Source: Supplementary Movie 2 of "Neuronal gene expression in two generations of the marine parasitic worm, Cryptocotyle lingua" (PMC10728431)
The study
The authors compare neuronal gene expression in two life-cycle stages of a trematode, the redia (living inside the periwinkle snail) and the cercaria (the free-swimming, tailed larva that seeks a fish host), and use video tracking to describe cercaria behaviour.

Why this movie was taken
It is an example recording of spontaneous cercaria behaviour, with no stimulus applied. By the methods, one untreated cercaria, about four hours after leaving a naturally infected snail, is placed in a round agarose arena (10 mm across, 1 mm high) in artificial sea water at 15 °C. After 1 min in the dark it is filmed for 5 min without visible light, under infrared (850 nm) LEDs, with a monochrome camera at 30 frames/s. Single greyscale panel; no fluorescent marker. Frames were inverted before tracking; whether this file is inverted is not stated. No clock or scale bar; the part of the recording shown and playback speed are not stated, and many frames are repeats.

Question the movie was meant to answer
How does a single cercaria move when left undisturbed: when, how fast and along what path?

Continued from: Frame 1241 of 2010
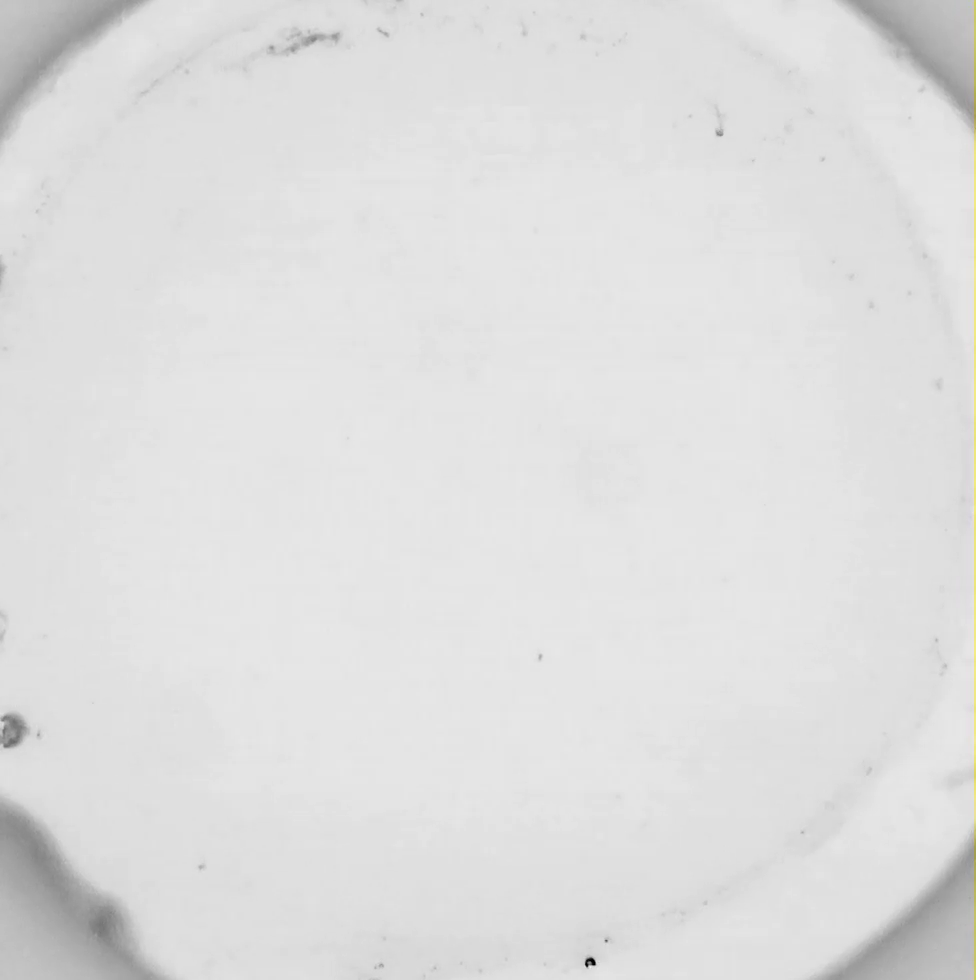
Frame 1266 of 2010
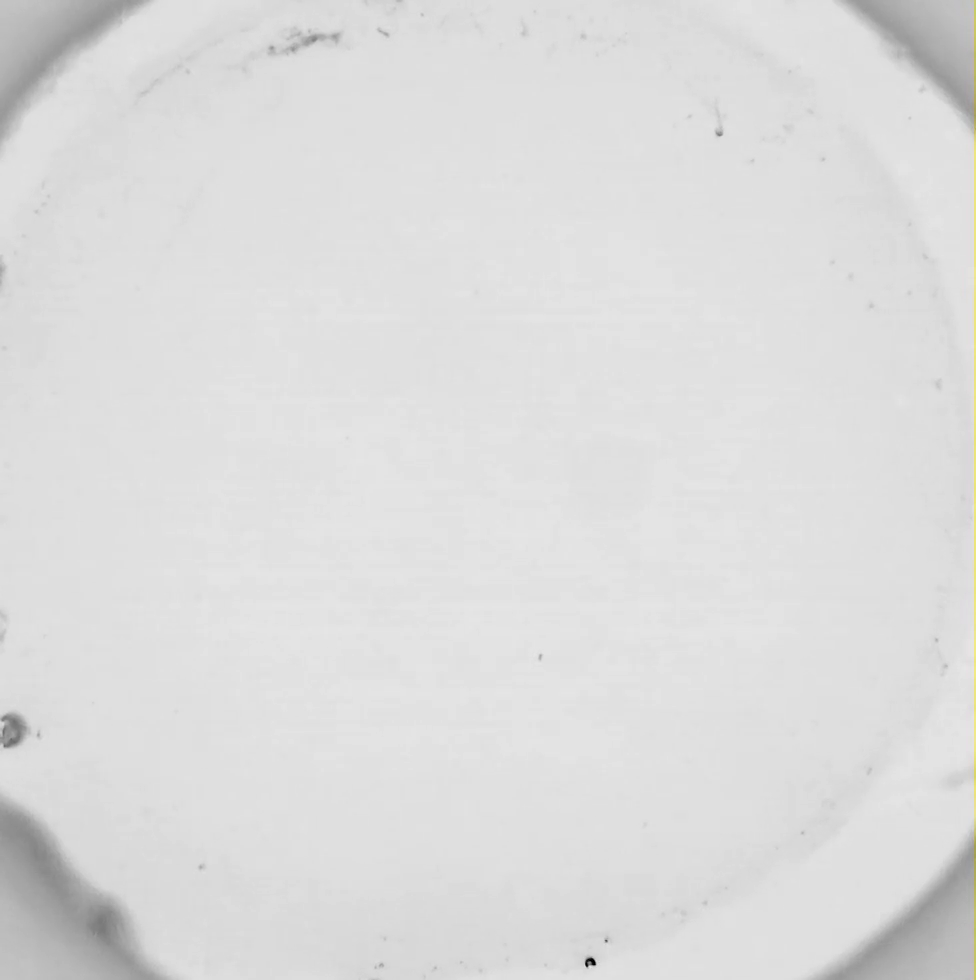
The cercaria has entered another rest, confirming the stop at about frame 1229. Its body holds the same place a little short of the wall through frame 1266, and its tail stays a thin, slightly curved line at nearly unchanged angle and length. The motor circuits have therefore probably stopped driving rapid beating.

The burst just ended lasted about 45 frames, with about 3 mm of winding path. It is the second shortest so far, after the burst of roughly 30 frames that ended by frame 645, yet it followed the longest rest. This single case gives no sign that a longer pause buys a longer swim, so rests and bursts may be timed separately. The nearby wall could have helped end it, but contact is not visible.

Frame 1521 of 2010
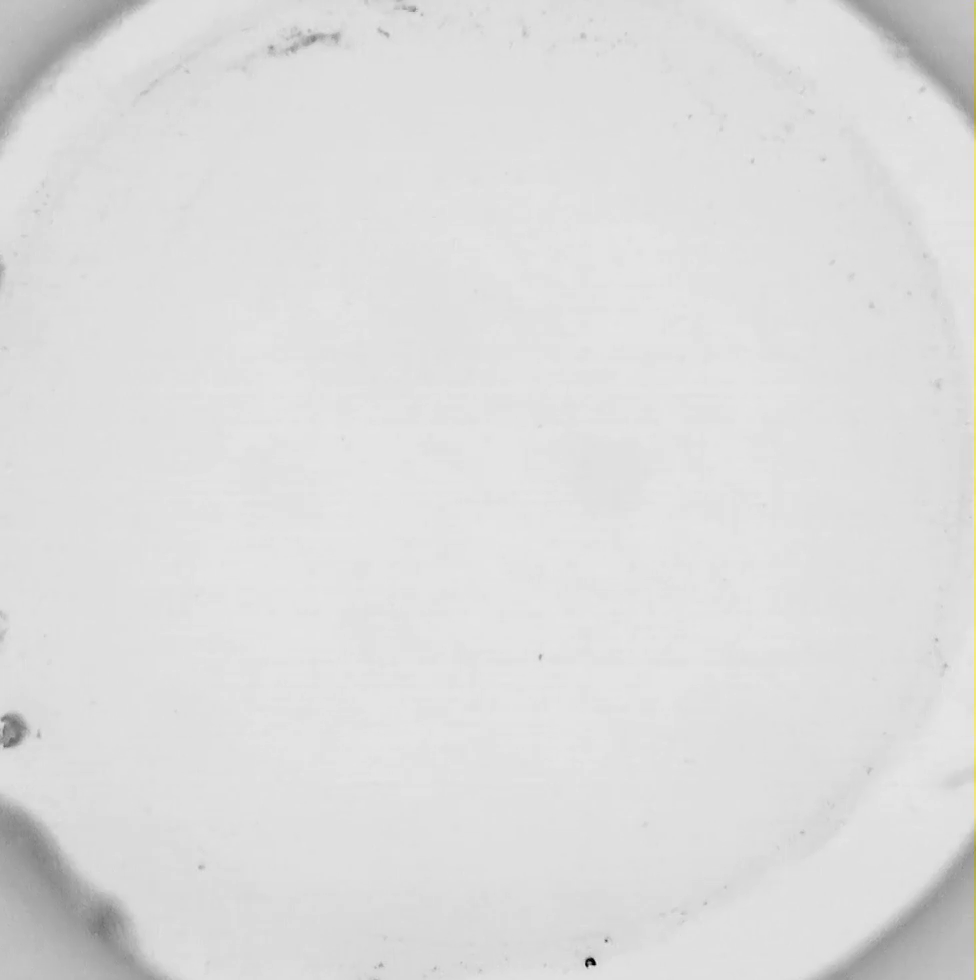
The cercaria rests until about frame 1417, nearly 190 frames after it stopped, then resumes swimming with no deliberate stimulus. From about frame 1280 its visible tail shortens by nearly half while the body outline grows and creeps about 0.06 mm, again suggesting a larva that sinks and turns, or slow changes in muscle tone.

The larva swims toward the side wall and comes almost to a standstill at about frames 1445 to 1449, roughly half a millimetre short of the rim, with its tail extended as a faint line behind it. It then leaves in nearly the opposite direction. This resembles the brief halt at frames 81 to 85, just before the first large turn: the tail rhythm lapses for a moment and restarts on a new heading. An unseen contact near the wall could have prompted this one.

From about frame 1457 it runs close to the arena edge at its usual pace, about 0.35 mm per four frames, with its tail trailing on one side or the other. It goes out of view past the edge of the picture at about frames 1509 to 1517. At frame 1521 it is the dark, elongated body among the edge debris, close to where it disappeared, so it has reached the margin of the arena; contact with the wall cannot be seen.

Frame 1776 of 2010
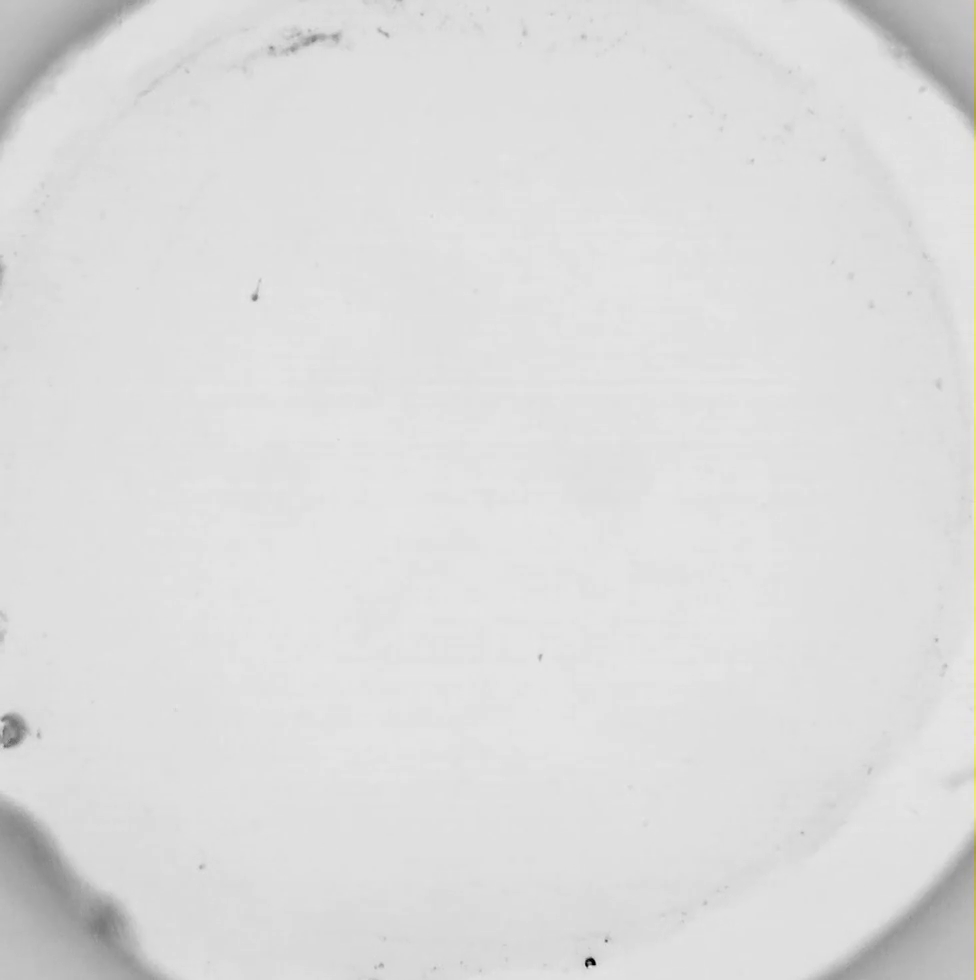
The cercaria leaves the arena edge, swims back into open water and enters another rest. It turns about near the edge until roughly frame 1533, with its tail still changing position, then swims almost straight inward for over 2 mm to frame 1565, turns by roughly 75 degrees and stops by about frame 1587. The shuffling at the edge recalls its earlier visit to the wall, and again contact or spontaneous turning could have set the exit course. This swim lasted about 170 frames from its start near frame 1421, the longest here, with one very brief halt and about ten frames out of view.

From frame 1589 to 1776 the tail is a thin, straight line and the body creeps only about 0.02 mm, so its circuits have probably stopped driving rapid beating. The visible tail shortens by about a fifth by frame 1650 and by nearly a third by frame 1776, mostly before frame 1705, and the body stops creeping at about frame 1690. Shortening and creep that fade together recall the second rest and fit a larva that sinks and turns until it settles on the floor. The body outline lengthens slightly at the same time, so tilt of a rigid, straight larva is not enough; a bent posture or changing muscle tone is probably involved.

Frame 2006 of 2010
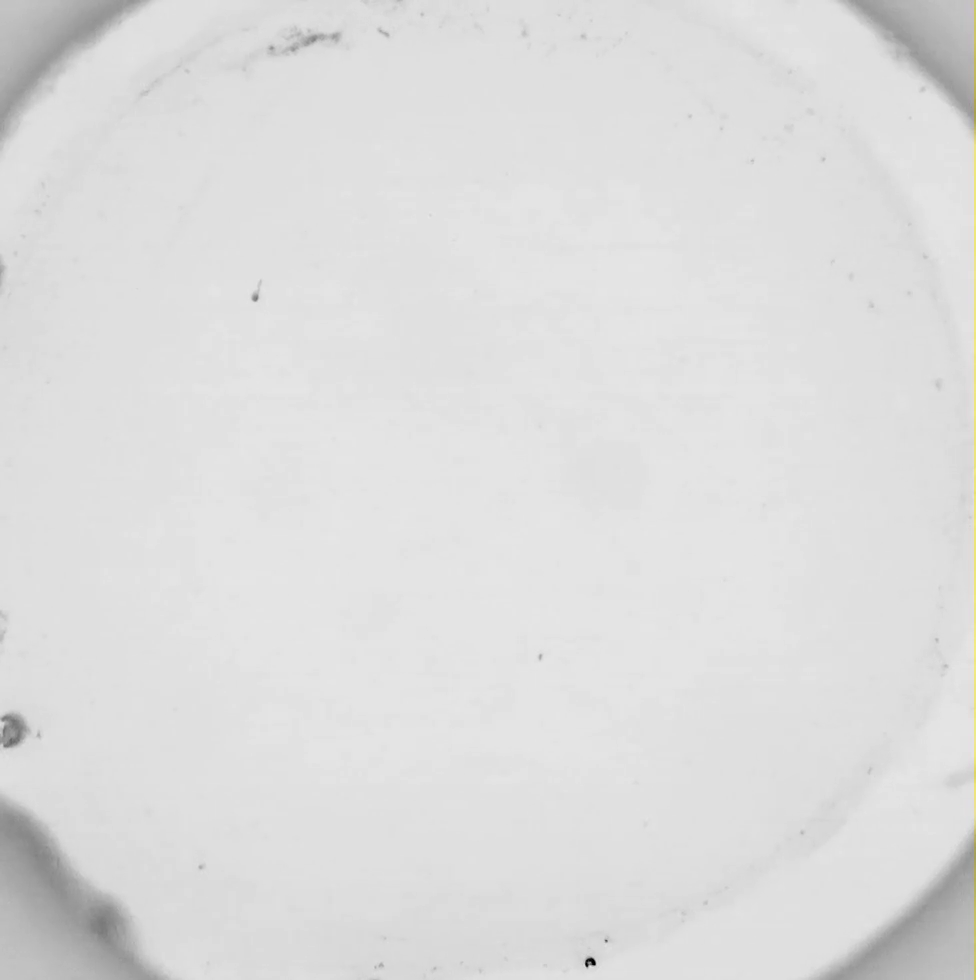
The cercaria stays at rest to the end of the sampled record, so its swimming circuits have probably stayed off. Its body is fixed in open water to within about 0.01 mm, and its tail remains a thin, straight line whose angle and length hardly change. The early tail shortening therefore stays on its plateau, as expected if the larva has settled on the floor, though steady muscle tone is not excluded.

At about 420 frames since it stopped, this pause exceeds the earlier maximum of about 316 and is still unfinished. It follows the longest swim, so recovery could contribute, but the 316-frame pause followed a burst of only about 85. Swim length alone therefore does not predict rest length here. Rests fill about 70 per cent of the record, consistent with rationing stored glycogen, although repeated frames prevent converting that into real time. Across the bursts the tail trails the body wherever it can be made out on straight runs, so this larva swims body-first.

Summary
The cercaria moves by switching a tail motor on and off. Central circuits probably start and stop alternating contractions along the tail, and at this size water drag halts the larva almost as soon as beating ends. The body leads and the tail beats behind it. Swimming carries the larva to new water, while resting saves stored energy, probably glycogen. In other work on this species, brief electrical bursts in the tail match the intermittent swimming, and a few spiking neurons at the tail base may start each burst (PMC4890892).

Times are in movie frames. After a brief opening rest, the larva swam from about frame 7 to 133, with a near-reversal at about 77–109. It rested to 313, swam toward the wall, made little headway near the edge (about 365–405), returned to open water by 425 and rested to 613. It swam at 617–645, 781–865 and 1185–1229, with rests of about 130, 316 and 190 frames after them. The longest swim, 1421–1585, reached the arena margin and took the larva out of view at about 1509–1517. It then rested to the end.

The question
The movie answers most of it. When: the cercaria swims without a deliberate stimulus in six bursts of about 30 to 170 frames; rests fill about 70 per cent of the record. Path: nearly straight or gently curved runs of 1 to 4 mm are broken by sharp turns, a loop (781–805) and shuffling near the edge; the bursts cover about 2.4 to 12 mm of path each, and most end in open water. Speed: runs are steady at about 0.3 to 0.4 mm per four frames, or about 2.5 mm/s if the file plays 30 real frames per second. Playback speed is unknown. The scale is estimated, but it gives a resting tail of about 0.3 mm, within the published 270–420 µm (PMC4890892).

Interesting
1. The visible tail shortens by about a third to a half in several rests (429–510, 1280–1410, 1589–1705) and merges with the body in another (645–777), but keeps its length in two (137–313, 865–1181). In two rests shortening and a small creep of the body fade together or nearly so (near 510 and 1700), suggesting that the larva sinks and settles on the floor. The body outline lengthens meanwhile, so tilt of a rigid, straight larva is not enough; a bent posture or muscle tone may contribute. The shortening is clear, its cause is not. Side-view filming, with immobilised larvae as a comparison, would separate these.

2. Rest length ranges from about 130 to at least 420 frames and does not simply follow swim length: a swim of about 85 frames preceded the 316-frame rest, and one of about 45 followed it. Restarts may be partly random rather than set by recovery. Confidence is low with so few bouts. Time-stamped recordings of many larvae, at different ages since leaving the snail, would test this.

3. Two large turns (about 81–85 and 1445–1449) follow a halt of only a few frames, with the tail briefly extended. The larva may change heading by pausing its tail rhythm and restarting it asymmetrically. The first halt is about 1.5 mm from the wall, so contact is unlikely there; the second is about half a millimetre from the rim. The halts are clear, the mechanism is a guess. High-speed, magnified filming would show tail strokes and body bending through such turns.

